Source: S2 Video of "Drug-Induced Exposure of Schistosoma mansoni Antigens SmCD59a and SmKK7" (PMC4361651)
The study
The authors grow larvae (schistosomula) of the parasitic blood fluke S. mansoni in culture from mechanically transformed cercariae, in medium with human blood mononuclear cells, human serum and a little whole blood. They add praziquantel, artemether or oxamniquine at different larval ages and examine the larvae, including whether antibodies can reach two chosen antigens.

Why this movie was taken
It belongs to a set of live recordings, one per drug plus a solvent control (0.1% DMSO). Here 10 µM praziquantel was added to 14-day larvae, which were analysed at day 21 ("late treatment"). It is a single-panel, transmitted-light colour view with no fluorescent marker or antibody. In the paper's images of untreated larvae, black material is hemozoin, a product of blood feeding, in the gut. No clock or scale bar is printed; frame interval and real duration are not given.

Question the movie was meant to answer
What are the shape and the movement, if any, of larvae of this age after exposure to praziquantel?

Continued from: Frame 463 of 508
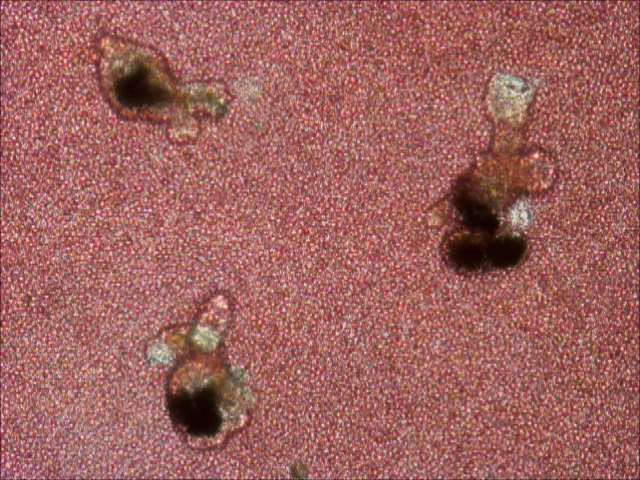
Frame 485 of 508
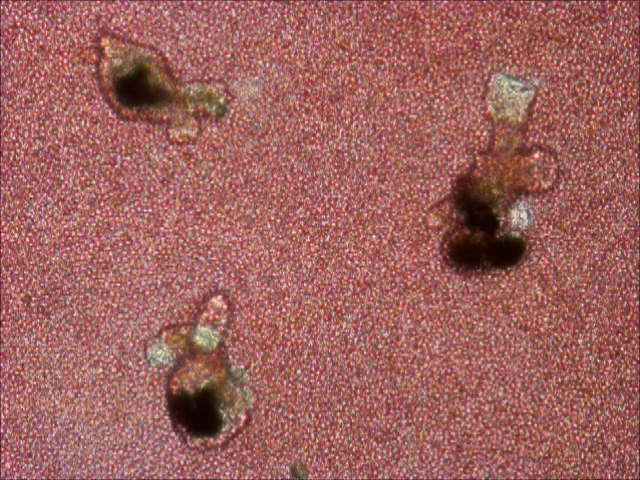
The lower larva holds its second body contraction and then begins to let it go. Its hemozoin stays forward for about the first half of the interval and then slides back a little over half the way, as the folded rim behind it smooths. Its bent tip leans furthest at about the same time and then starts to swing back. Tip and body releasing together suggests that they share a drive, or that body pressure falls as the muscle lets go.

The larva with the lobed gut keeps its terminal knob contracted throughout and shows no release. The end stays flat and sharply cornered, while the broken dark marks across it gather in small steps into a straighter oblique edge close to the tip. A sustained squared shape with a shifting edge fits muscle that stays active and keeps adjusting, perhaps tilting a sucker rim. This is now the longest hold of the knob in the movie. Because the earlier contractions all relaxed, it could be a long beat or the start of a more lasting contracture.

The thin flap beside the hemozoin softens while the knob stays square, which weakens any link between them. The third larva stays contracted with little change.

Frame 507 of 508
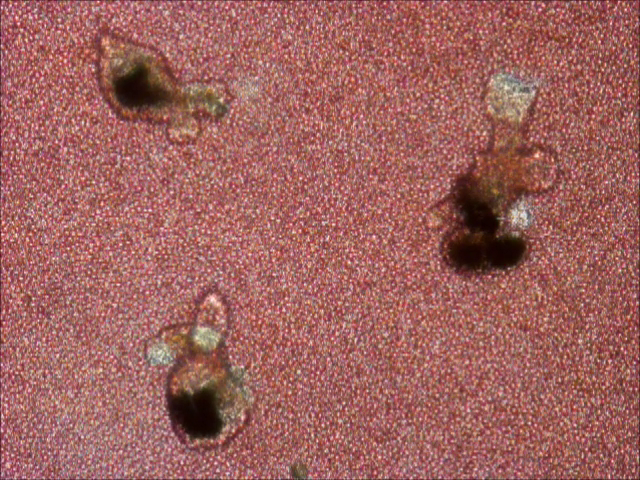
The lower larva finishes relaxing in both body and tip. Its hemozoin returns to its resting place and the folds in the rim behind it are gone, while the bent tip swings back step by step toward the body axis over a fixed base and goes from a slim finger to a broader oval with a small point. The fibres that had shortened on one flank are probably letting go. Its second body contraction has thus built, held and reversed like the first, which only working muscle readily explains.

The larva with the lobed gut still holds its fifth contraction as the movie closes: its terminal knob stays square while the dark edge breaks up slightly, so a long beat and a lasting contracture remain unresolved. The flap beside its hemozoin sharpens again with the knob already square, further weakening any link.

The third larva's narrow end draws out a little into a sharper cone, but its hemozoin remains displaced, so most of its contraction persists.

No larva has crawled. These praziquantel-exposed larvae are misshapen and stay in place, but they still make small contractions at their ends and, in two of them, in the body.

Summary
A schistosomulum moves by alternating circular and longitudinal muscle beneath a living tegument, and stores heme from digested blood as hemozoin in its gut. In other work praziquantel opens a TRPM channel, raising calcium, contracting muscle and damaging the tegument [PMC6901322]. Frame interval is unknown, so times are frame numbers; the recording also advances in small jumps with repeated frames, so the speed of a contraction cannot be read.

From frame 1 the three larvae are short, constricted and swollen, with dark, probably hemozoin-filled guts. None crawls, but all move. The larva with the lobed gut repeatedly squares and rounds a terminal knob, probably its head end: contractions were noted by frames 41, 103 (partial), 171, 313 and 409, with relaxations by 67, 131, 195 and 331–347. Its body is only nudged. The fifth was held to frame 507. The lower larva's clear tip slowly narrows and widens, bends by 449 and straightens by 507; its body also contracts twice, pushing hemozoin forward at 313–319 and 456, and relaxes by about 425 and 507. The third larva extends its narrow end slowly, retracts it a little by 171 and strongly at 251–285, relaxes by about 311, then contracts from 328 to about 347, with hemozoin displaced, and largely stays so to the end.

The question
The larvae are compact and misshapen, with swollen dark regions, constrictions, rounded bulges and pale knobs (frames 1 and 507). They do not travel, but weak movement persists in each. It is clearest in the terminal knob (rounded at 223 and 301, angular at 313 and 507), in the lower larva's bending tip and jumping hemozoin (449–507), and in the third larva's shortened swollen half (extended at 249, contracted at 347).

The solvent-control recording shows what is missing: smooth tubes with a looped gut that lengthen, constrict and sweep hemozoin along the body. The movie answers shape and movement clearly for these three larvae. It answers only partly for larvae of this age generally, because few animals are shown, pre-treatment views are lacking and time is uncalibrated.

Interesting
1. Body muscle still works, but in small strokes. Hemozoin shifts by only a few percent of its own length in the lower larva, and the third larva's swollen half shortens by roughly a tenth. The strokes are clear; whether damaged muscle, weak nervous drive or a swollen, stiff body limits them is a guess. Test with calcium imaging, phalloidin staining, serotonin stimulation and drug washout, alongside DMSO larvae.

2. Shortening takes few recorded frames, while release takes tens, and the knob and the third larva end in long holds. Slow calcium clearance leading toward contracture would fit, but so would continued nervous drive. The asymmetry is likely; its cause is unknown, and the movie ends before the holds resolve. Test with longer, timed recordings across drug doses.

3. Separate larvae sometimes change in the same recorded step (171, 313, 456). This may be chance, bunching by the recording, or a shared stimulus such as vibration, to which the larvae respond; distant blood cells do not shift. Confidence in a shared stimulus is low. Test with evenly timed video and controlled taps to the dish.

